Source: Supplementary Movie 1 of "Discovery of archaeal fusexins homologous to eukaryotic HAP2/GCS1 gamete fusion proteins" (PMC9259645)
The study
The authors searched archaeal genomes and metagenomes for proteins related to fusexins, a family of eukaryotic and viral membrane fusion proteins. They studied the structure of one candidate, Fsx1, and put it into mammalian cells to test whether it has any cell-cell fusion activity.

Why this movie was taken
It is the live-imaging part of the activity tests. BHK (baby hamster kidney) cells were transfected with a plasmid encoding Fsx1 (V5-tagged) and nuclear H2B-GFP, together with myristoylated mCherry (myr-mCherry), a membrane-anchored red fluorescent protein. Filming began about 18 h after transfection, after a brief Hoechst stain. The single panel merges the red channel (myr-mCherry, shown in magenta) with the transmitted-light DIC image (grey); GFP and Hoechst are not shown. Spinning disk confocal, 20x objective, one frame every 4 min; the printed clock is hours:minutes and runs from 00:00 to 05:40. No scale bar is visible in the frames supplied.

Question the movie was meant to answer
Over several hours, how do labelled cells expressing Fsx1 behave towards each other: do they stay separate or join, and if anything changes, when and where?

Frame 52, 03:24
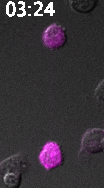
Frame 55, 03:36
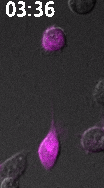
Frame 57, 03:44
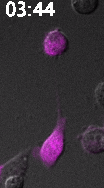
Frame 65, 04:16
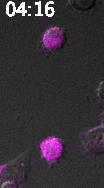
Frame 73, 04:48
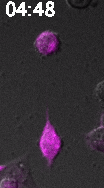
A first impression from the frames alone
A long-lived thin thread does not merge the cells, but a thicker, load-bearing contact is followed by merging within minutes. Frames: the notes trace a hair-thin mCherry-lined thread across the gap from 02:48 to about 04:12, while the bodies keep different brightness and stay apart. After the stouter process touches at 05:04, the partner is pulled into a teardrop at 05:08, and the neck opens by 05:12 to 05:20. Inference: Fsx1 may need a minimum contact area, enough protein at the junction, or tension to open or widen a pore. Alternatively, the thread already had a tiny pore that could not expand, or it ended without touching the partner.

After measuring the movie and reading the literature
A thin thread, then one bridge that merges
In the single filmed pair, two cells carrying an archaeal fusion protein were linked by a hair-thin membrane thread for over an hour without visibly joining and joined within about 12-16 minutes of a later, thickening bridge, but one event cannot tell whether thickness caused the joining or was the joining itself.

One pair, one fusion, one movie; no control movie, no image of Fsx1, no cytoplasmic dye and no force test exist. Any claim about why these cells merged is therefore untested.

Two mCherry-labelled, Fsx1-transfected BHK cells start apart, round up and end as one spindle. A thin red line lies between them once the DIC signal is removed, well above the same search in empty columns. Its lower part is present in 14 of 15 frames from 01:32 to 02:28. From 02:48 to 04:24 signal reaches the partner's visible edge in 24 of 25 frames, in 19 at least twice the larger null. The bodies stay visibly separate. The thread is then undetectable at 04:32-04:40, through breakage or loss of focus.

The contrast with a stout contact is weaker than described. At 03:28-03:48 the lower cell already pushed a bright process up along the thread, came within 36 px of its partner and collapsed in one frame. It did not touch, so it is not a failed thick contact. The second push, on nearly the same line, did reach the partner, and merging followed (1 of 1). At its narrowest point the signal was 1.2, 6.7, 13.9, 32, 134 and 259 in successive frames from 04:56. The junction starts thin and widens without a plateau, so its width cannot be separated from the opening neck.

Two points count against a neat tether story. The thread is at null just before the second push, and evidence for a link at 04:52-04:56 conflicts between two measurements. Load is also unsettled: the partner moved about 7 px toward the lower cell in the first push and back, but had been drifting that way beforehand. It is clearly drawn out at 05:08.

Unequal brightness does not show a closed thread: on assumed values, membrane dye crossing a 50-100 nm tube would barely change it in 84 min (inference). The ratio also wanders with shape, focus and saturation, and total red nearly halves at 05:20.

The end state is seen: two nuclei in one body without a visible partition. Fig. 4g shows the late bridge; its panels omit the first push, and no passage read discusses the thread. The nearest opened result, spike/ACE2 cells, shows long-lived protrusive contacts with later dilation. Best reading, about even odds: a tether-guided extension whose thin junction widened into the neck. A need for area, Fsx1 density or tension remains possible.

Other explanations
(a) First reader: minimum contact area, enough Fsx1 or tension is needed (about 0.2). For: over an hour of thread without visible merging, then merging after the process arrives (1 of 1). Against: Fsx1 not imaged, width inseparable from neck opening, first push never touched, thread may itself carry load. (b) The thread never docked or broke by 04:32, and fusion followed the first real contact (about 0.25). For: null in 69-71, 72-73 near null at the junction. Against: signal at the cell edge in 24 of 25 earlier frames. (c) The thread was already open, as a nanotube or unsevered division bridge, and merging is its widening (about 0.05 as a division bridge; otherwise part of the best reading). For: slow expected exchange. Against: cells separate at 00:00, no thread detected in frames 1-13, no mitosis seen; sister-cell fusion is common in BHK assays (PMC9671554). (d) Artefact: excluded for the thread (colour-only, persistent, changes angle), but focus may explain dropouts and the 05:20 brightness fall.

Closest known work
Nearest opened: PMC8104966, spike/ACE2 cells, dozens of live events: long-lived protrusion synapses, fusion often within minutes but frequently after longer, pore dilation usually after retraction of a spike cluster. Same: lasting protrusive contact, later dilation. Differs: other fusogen, and fusogen imaged. PMC8429379 (opened in passages): nanotubes abundant before osteoclast/macrophage fusion, thin/thick, open/closed; differs in cell type and fusogen. PMC9671554 (opened in passages): live EFF-1 and IZUMO1 fusion of BHK cells, typically sister cells; same host and assay; no thread or width analysis in the passages read. Abstract only: PMC7615193 (tension opposes lipid mixing, favours late pore expansion), PMC4256407 (filopodia in myoblast fusion). Left as new: only that one Fsx1 pair shows a thread, a retracted first push and a second push that merges.

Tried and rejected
Brightness equalisation as a test for an open thread: rejected, expected exchange is within measured swings. Upper-cell displacement as proof of load on the thread: rejected as proof (prior drift, p 0.053). A check drift estimate gave jumps up to 3 px on featureless fields; the debris-template check gave <=0.5 px vertically, though template correlation before frame 59 is only 0.28-0.52. A check values for frames 79-80 discarded (edge finder failed); a check used instead. Earlier claim that a thread-level link at 04:52-04:56 was established: downgraded, checks conflict. Thread width in micrometres: not measurable at about 0.7 um/px. Checks stopped with errors once the cells were joined; only earlier values are used.

